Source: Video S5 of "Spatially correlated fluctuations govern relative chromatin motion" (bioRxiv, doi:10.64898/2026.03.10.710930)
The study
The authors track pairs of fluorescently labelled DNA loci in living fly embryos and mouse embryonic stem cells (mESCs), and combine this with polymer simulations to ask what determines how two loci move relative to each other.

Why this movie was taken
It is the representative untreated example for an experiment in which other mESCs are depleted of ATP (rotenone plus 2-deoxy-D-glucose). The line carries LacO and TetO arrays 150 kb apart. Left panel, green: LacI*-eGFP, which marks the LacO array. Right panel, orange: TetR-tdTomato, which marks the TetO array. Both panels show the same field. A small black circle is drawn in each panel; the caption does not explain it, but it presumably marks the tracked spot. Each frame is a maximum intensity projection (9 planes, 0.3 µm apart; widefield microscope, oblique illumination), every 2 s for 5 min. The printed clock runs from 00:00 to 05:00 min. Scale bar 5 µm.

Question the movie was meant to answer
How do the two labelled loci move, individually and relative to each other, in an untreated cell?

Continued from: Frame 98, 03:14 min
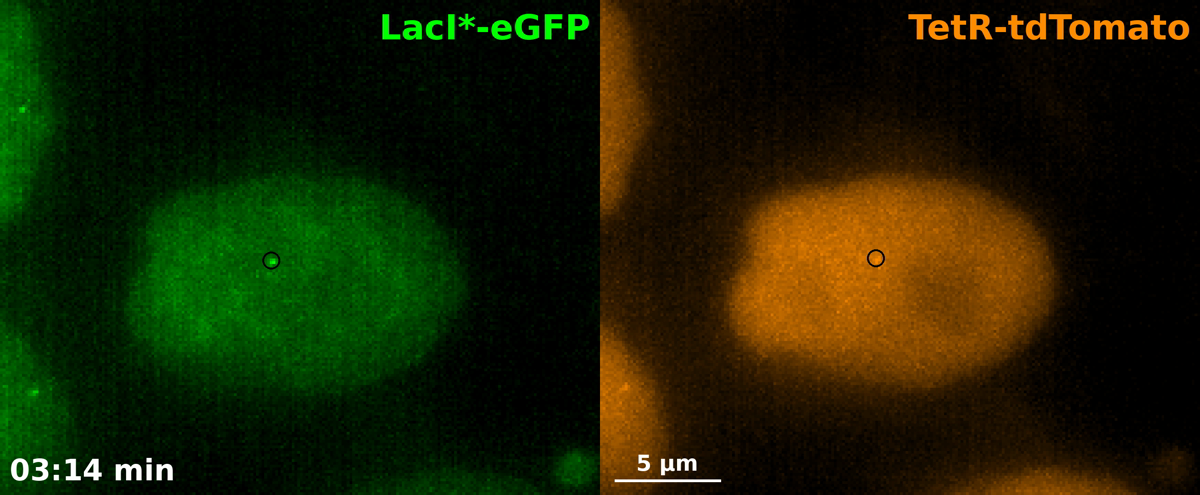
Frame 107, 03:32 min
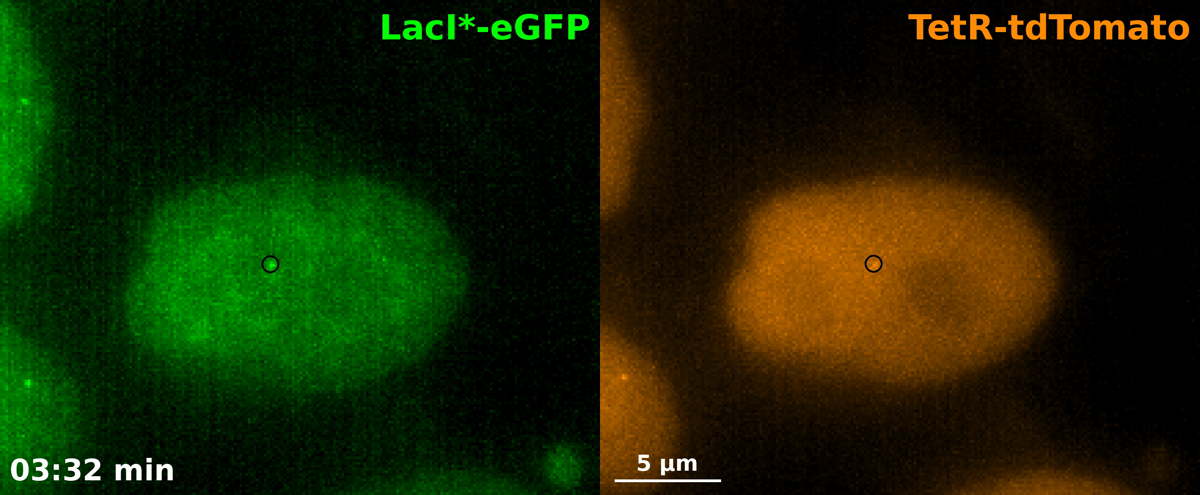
The two loci hold their place for about 10 s and then shift together, as if the chromatin carrying both arrays were displaced as one piece. LacO and TetO stay within about 0.1 µm of their starting positions until 03:24. Both then step away from the nearer envelope and settle by 03:28, ending about 0.2 µm and 0.3 µm from where they began, which undoes TetO's earlier outward move. The projected separation falls from about 0.3 µm at 03:16–03:18 to 0.2–0.25 µm, and to 0.15 µm by 03:32. The opening was therefore another passing conformation of the 150 kb linker, with too small a closure to suggest reeling in.

The nuclear outline stays put, and the repressor texture at both ends of the nucleus does not turn, so whole-nucleus movement or rotation is unlikely; texture closer to the pair shifts slightly with it, as local chromatin motion would do. Both neighbours' loci drift about 0.4–0.5 µm the opposite way, arguing against stage drift. Whether ATP-driven activity or thermal forces caused the step is unresolved. The dent persists at 0.2–0.25 µm while the lower neighbour's nucleus advances by about 0.5 µm toward that end.

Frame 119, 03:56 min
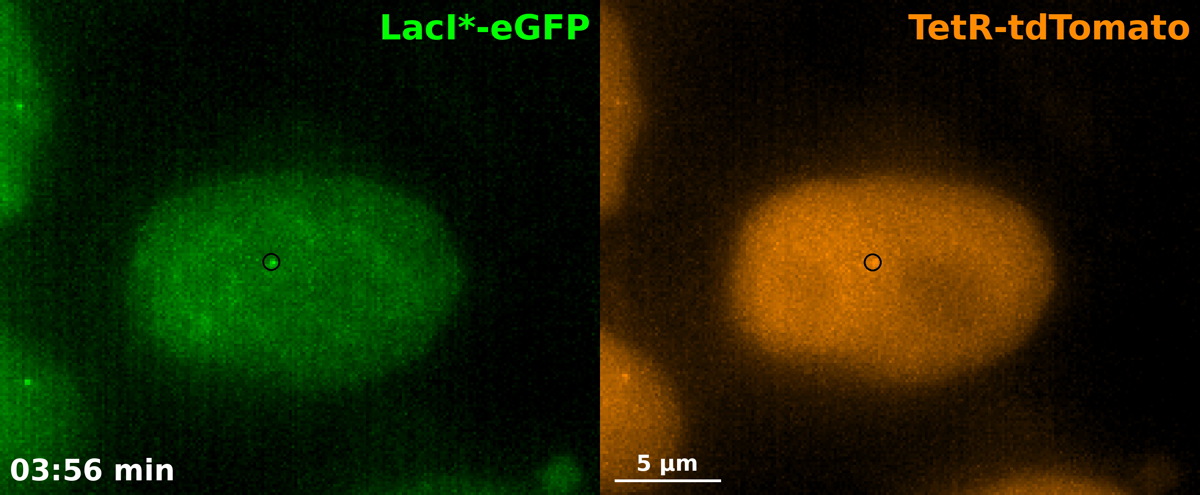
The nucleus rounds out again while the two loci keep jiggling in place. The dent at the end farthest from the probable nucleolus persists until about 03:44, fades from 03:48, and is gone by 03:56, leaving a smooth envelope in both repressor signals. As it fills, the interior of that end shifts about 0.2 µm toward the dented side, while the nucleolar end stays put. The neighbours move little meanwhile, the upper edge retreating by only about 0.15 µm, so no large release of outside pressure is visible. Easing of cytoskeletal pull or the nucleus's own elasticity could restore it; rotation carrying a fold out of view is also possible.

The loci show no matching jump. LacO stays within about 0.15 µm, while TetO makes excursions of about 0.2 µm, first away from the nucleolus, later toward the nearer envelope, and returns close to its start. Their projected separation goes from about 0.15 to 0.25, 0.1 and 0.2 µm before ending below 0.1 µm, and its direction changes too. The 150 kb linker therefore still reorients within seconds, without steady closing. The final near-overlap resembles earlier passing approaches and need not mean a loop.

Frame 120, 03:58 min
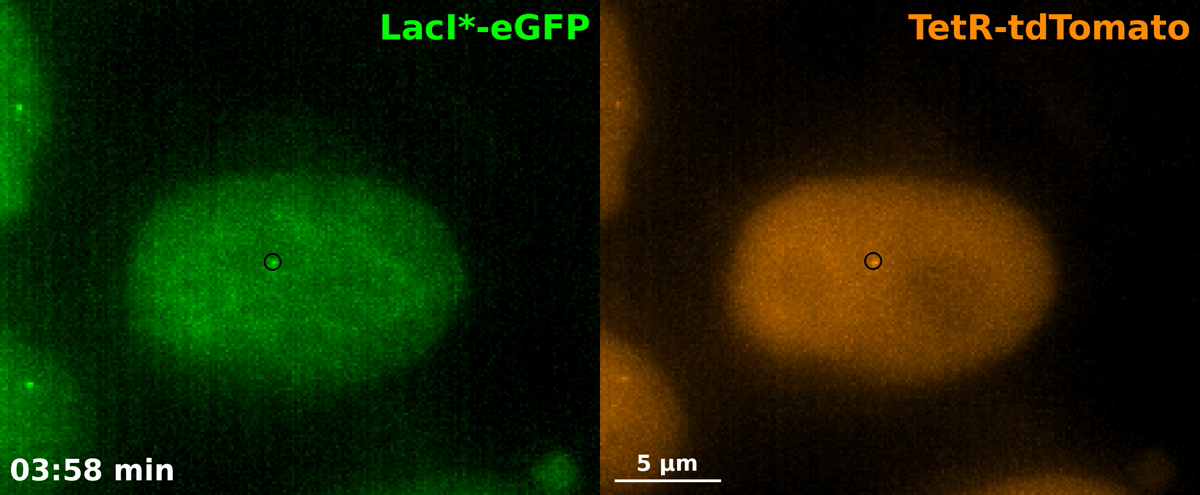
The two loci stay nearly superimposed over these 2 s. LacO and TetO each move by less than 0.1 µm, close to the localisation error, and their projected separation remains below 0.1 µm. The close approach at 03:56 has therefore lasted at least one more frame. The linker stayed about as compact from 01:14 to 02:20 and still reopened, so this does not establish a loop, and a gap in depth would be hidden.

The nucleus keeps its smooth, recovered outline and hardly moves. In the lower neighbour, LacO shifts about 0.15 µm and TetO about 0.1 µm, in a partly similar direction. The tracked pair does not follow, so that motion is probably local to that nucleus.

The TetR haze dims in all nuclei together while the TetO spot stands out more clearly, which points to illumination or display scaling rather than more TetR binding the array.

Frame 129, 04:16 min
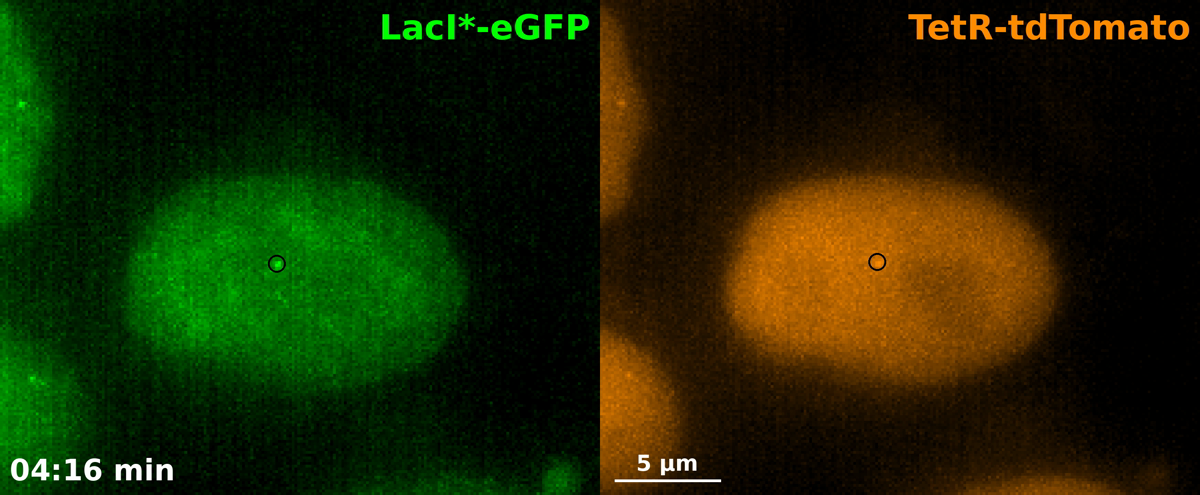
The two loci spend about 10 s jiggling in place and then shift together, as expected if the chromatin carrying both arrays moves as one piece. Until 04:10, LacO stays within about 0.1 µm, while TetO makes a small move toward the probable nucleolus and back. From 04:10 to 04:16 both then travel about 0.2 µm toward it.

Their projected separation remains around 0.1 µm or slightly less, so the 150 kb linker has stayed compact in the sampled frames for about 20 s. A persistent loop is possible, but slow relaxation, a chance run of close conformations or separation hidden in depth would look the same.

The nucleolus and the nuclear end beyond it hardly move, so local chromatin motion is likeliest. The neighbours' spots also shift by 0.1–0.3 µm, partly in the same direction, so a little drift may contribute. The opposite end of the nucleus appears to extend slightly, although the brighter TetR haze could exaggerate that. One shared step cannot show whether ATP-driven activity moved the pair.

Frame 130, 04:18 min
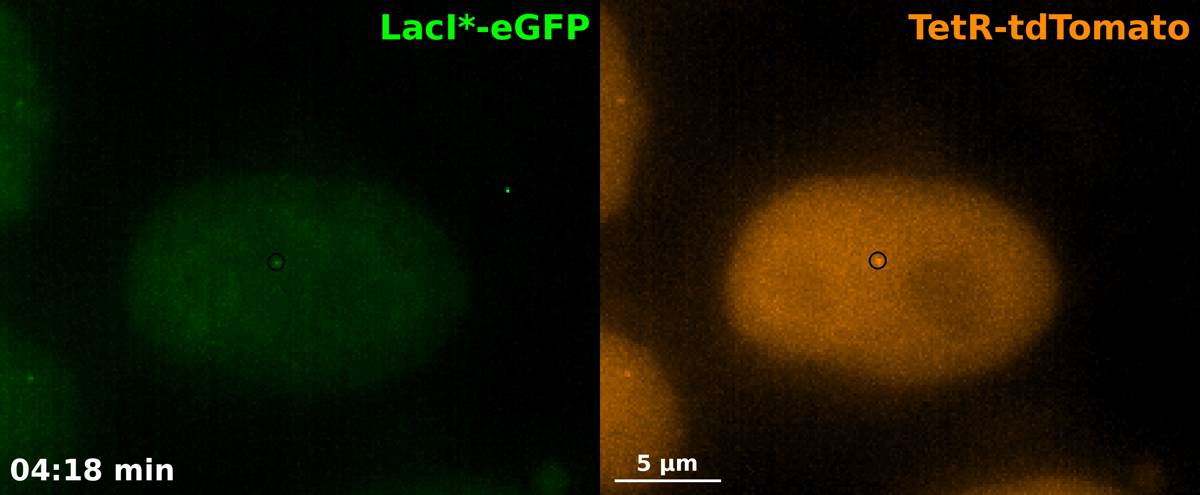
The two loci stay close together and make only a small move, so the shift toward the probable nucleolus does not continue beyond 04:16. LacO and TetO each move by about 0.1 µm or less, mainly toward the nearer envelope, which is near the localisation error. Their projected separation remains around 0.1 µm, extending the compact phase by one frame. This neither establishes a loop nor rules one out, because a slack 150 kb linker can also stay folded for this long and depth is hidden.

The nucleus keeps its smooth outline, and the probable nucleolus stays in place. The neighbours' spots shift about 0.1–0.2 µm, so slight drift could account for part of so small a step.

The LacI* haze and spots dim together in every nucleus as an intense, pixel-sized point appears outside the cells, so the display was probably rescaled to that point; this is not evidence that repressor left the array.

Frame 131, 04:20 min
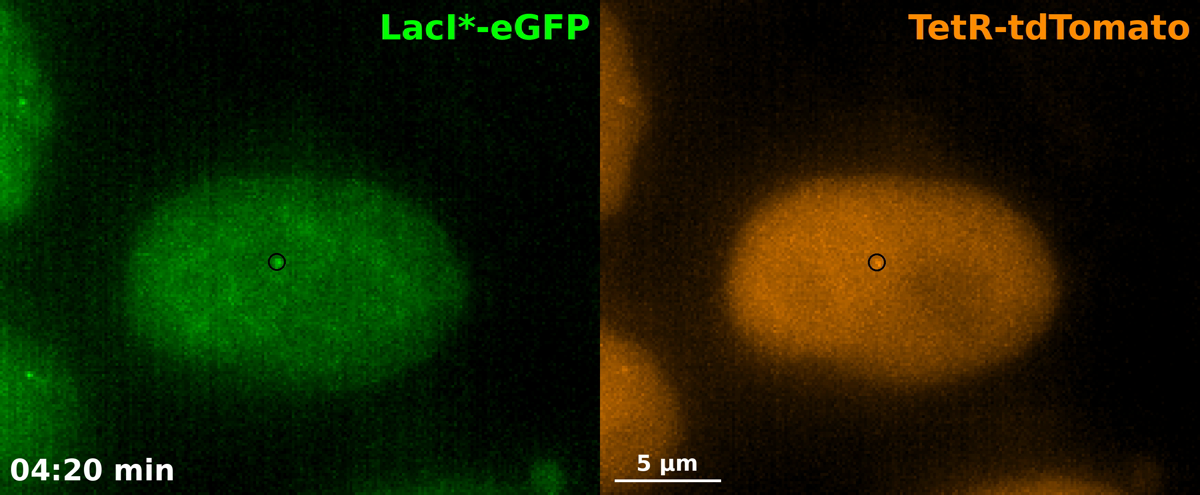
The two loci hold their place, still close together. LacO and TetO each move by less than 0.1 µm, within the localisation error, and their projected separation stays around 0.1 µm or below. The compact phase of the 150 kb linker has therefore lasted one more frame, about 24 s in the frames sampled since 03:56. That is still compatible with either a loop or a slack tether that happens to be folded, and depth remains hidden.

The nucleus keeps its smooth outline. In the lower neighbour, LacO and TetO shift together by about 0.2 µm, which the tracked pair does not follow, so that motion is probably local to that nucleus or its chromatin.

The LacI\* haze and spots recover in every nucleus as the isolated bright point outside the cells disappears. This supports display rescaling as the cause of the dimming at 04:18, rather than repressor leaving and rebinding the arrays.

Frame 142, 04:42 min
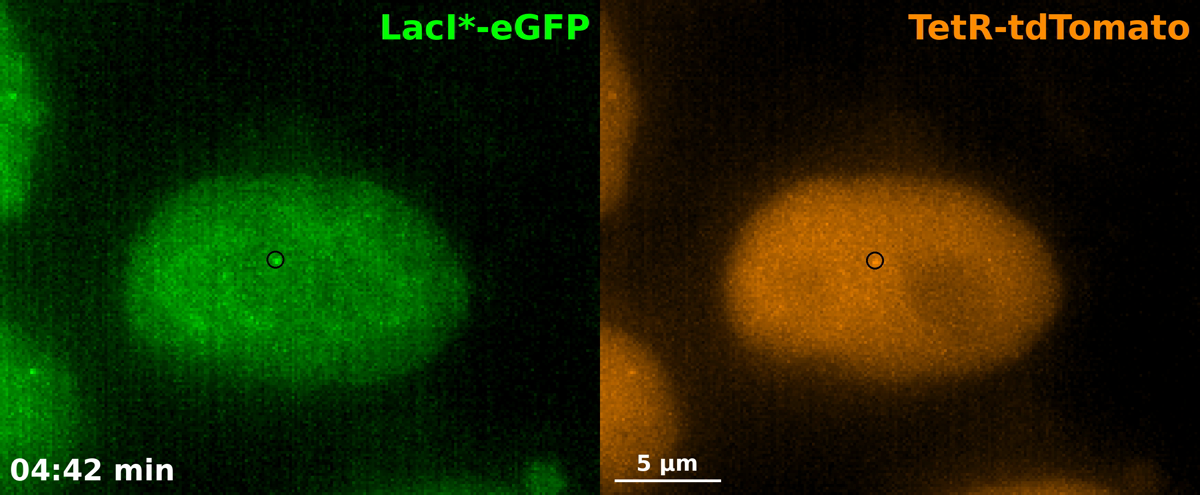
The two loci wander out and part of the way back as a pair while the 150 kb linker stays compact. From 04:20 to 04:34, LacO and TetO both shift about 0.25 µm toward the nearer envelope and slightly away from the probable nucleolus, then recover about 0.1 µm by 04:42. The repressor texture around the pair shifts about 0.1 µm the same way while both nuclear ends stay put, so a region of chromatin larger than the 150 kb segment was probably displaced and then partly pulled back, with no directed transport.

Their projected separation mostly stays below 0.1 µm, reaching 0.17 µm at 04:30. The close phase has lasted about 46 s, somewhat shorter than the one from 01:14 to 02:20, so its length alone does not favour a loop. In a similar 150 kb mESC line, close states within about 0.15 µm lasted some 6–16 min with cohesin, depending on CTCF sites, and still about 2 min without it (PMC9729113). A slack linker, or a gap hidden in depth, remains possible.

The upper neighbour's loci travel about 0.5 µm partly the same way, but the tracked nucleus's outline barely moves, arguing against stage drift.

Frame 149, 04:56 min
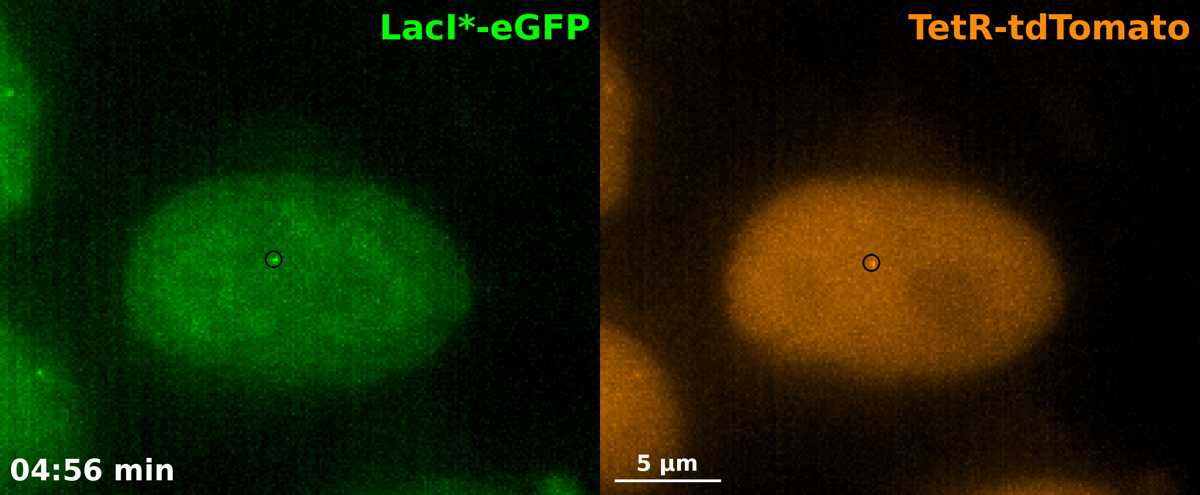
The compact phase ends: the 150 kb linker opens again, so the close pairing since 03:56 lasted about 50 s and was not permanent. LacO and TetO nearly coincide until 04:44, then their projected separation widens to about 0.2–0.25 µm by 04:48. It narrows to roughly 0.1 µm at 04:54 and is back near 0.2 µm at 04:56. TetO does most of the moving, about 0.2 µm away from the nearer envelope and from the probable nucleolus, while LacO shifts about 0.1 µm.

A slack tether relaxing from a folded state would do this. Release of a transient cohesin loop would look the same, and so would a gap rotating out of depth, so the reopening does not settle what held them close.

The nuclear outline and nucleolus hardly move, so this is probably local chromatin motion. The neighbours' LacO spots travel about 0.2–0.35 µm in opposite directions, as expected from continuing cell rearrangement rather than stage drift.

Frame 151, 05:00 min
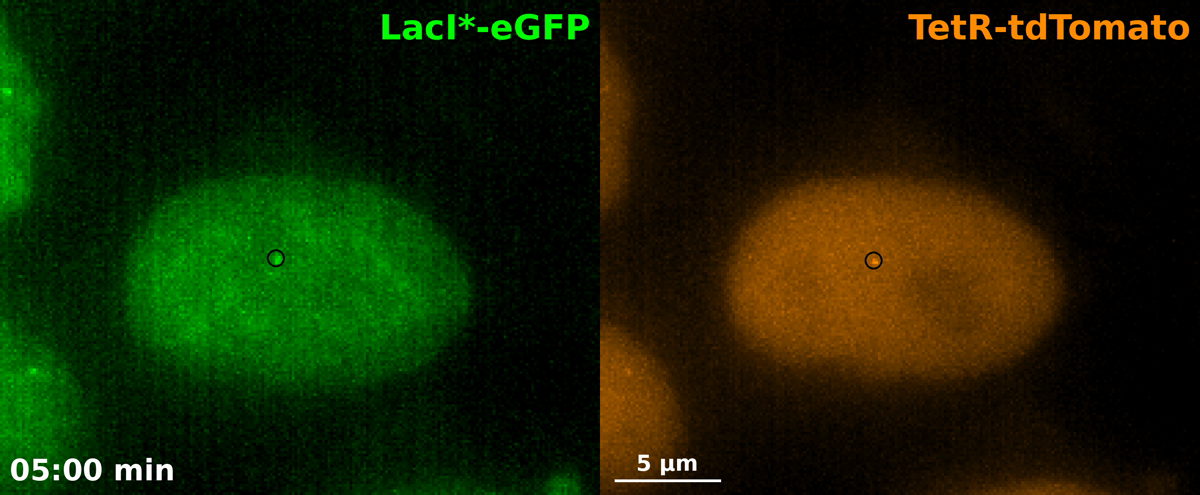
The two loci close up slightly and then step together, so the movie ends with the 150 kb linker still fluctuating. The projected LacO–TetO separation falls from about 0.2 µm to 0.15 µm by 04:58, through small moves near the localisation error, and stays there. By 05:00 both loci have shifted about 0.15 µm toward the nearer envelope and slightly toward the probable nucleolus. The nuclear outline hardly moves, and the lower neighbour's two spots travel about 0.3–0.5 µm largely along the nuclear axis, away from the tracked nucleus, so the tracked pair probably moved with its local chromatin rather than with the stage.

Across the five minutes, the individual loci wander through local jiggle, motion shared with surrounding chromatin and some whole-nucleus movement. Their projected separation averages about 0.15 µm and never exceeds about 0.4 µm, repeatedly opening, closing and changing direction. That fits a loose polymer tether; transient loops during the two long close phases, 01:14–02:20 and 03:56–04:44, remain possible. How much of this motion needs ATP can be judged only against the depleted cells.

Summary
In this untreated interphase nucleus, 150 kb of chromatin tethers LacO and TetO. Collisions, and possibly ATP-using processes, displace each array, while the polymer and crowded surroundings hold both in a small territory. From 00:00 to 01:14 they alternated between shared steps (00:24–00:32) and independent excursions, such as TetO's 0.4 µm move toward the probable nucleolus (00:32–00:40), which then reversed. The pair swapped order at about 00:36, by 00:44 and at 02:18. Their projected separation alternated between open phases (mean about 0.2 µm, with peaks of 0.4 µm at 00:16 and about 0.3 µm near 00:48, 02:50 and 03:16) and two long close phases (01:14–02:20 and 03:56–04:44, means below 0.1 µm), both of which reopened. When the loci moved as a pair, the surrounding chromatin tended to move with them.

The nucleus also moved. Its end farthest from the probable nucleolus became dented from about 01:48, most deeply (about 0.3 µm) near 02:20–02:32, and was smooth again by 03:56. The whole nucleus crept about 0.7 µm along its long axis, mostly between 01:50 and 03:06, carrying both loci, while the upper neighbour's nucleus retreated by about 2 µm and the lower neighbour's advanced as far. Cell rearrangement is the probable cause.

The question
Partly answered. Individually, each locus jiggles by about 0.1–0.2 µm over seconds, with occasional excursions of 0.3–0.5 µm, and ends roughly 0.7–0.9 µm from its start. Much of that net displacement follows the nucleus. Measured against the nucleus's centre, each locus moves about 0.3 µm (root mean square) in two minutes, and the displacements of the two are strongly correlated (about 0.7–0.8 over 16–30 s). Relative to each other, the loci stay within about 0.4 µm in projection; their separation vector changes by about 0.1 µm in 2 s, close to localisation error, and by 0.3 µm in two minutes, changing length and direction (00:32–00:48, 02:14–02:28, 04:44–04:56). They therefore behave as loosely coupled, without sustained approach or directed transport. Because nearby chromatin shares their motion, the correlation need not come from the 150 kb linker alone. Hidden depth, localisation error and a single cell prevent a quantitative law of motion, and this movie alone cannot show whether the motion needs ATP.

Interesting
1. The nuclear envelope dents and recovers (about 01:48–03:56). This could report pressure or pulling as neighbours move, and such strain could add to single-locus motion. Late G2 nuclei in other work also show growing inward fluctuations (PMC10338514). I am fairly confident of the outline change, but not of its cause, since rotation could mimic it. Labelled lamin and actin, a cell-cycle marker, 3D imaging and actomyosin inhibition would test it.

2. The loci stay close for about 66 s (01:14–02:20) and again for about 50 s (03:56–04:44), then separate each time. These could be transient cohesin loops or a slack linker folded by chance or along the depth axis. In a similar 150 kb mESC line, close states lasted about 6–16 min with cohesin and about 2 min without (PMC9729113), so brief closeness does not require a loop. Confidence in a loop is low. Dwell times from many 3D tracks, with and without acute RAD21 depletion and compared with loop-free polymer simulations, would help.

3. The pair's shared displacements are mirrored, at roughly a third to a half of their size, by the repressor texture up to about 3 µm away, and more weakly at the nuclear ends (most steps, for example 00:20–00:30, 02:34–03:06 and 04:20–04:34). Chromatin or nucleoplasm may move coherently over micrometres, as reported in other cells (PMC9225503), carrying loci together whether or not they are linked. I am moderately confident of the correlation, less so of its cause, since nuclear rotation and deformation contribute. Labelled bulk chromatin, loci on another chromosome and ATP depletion would separate these explanations.

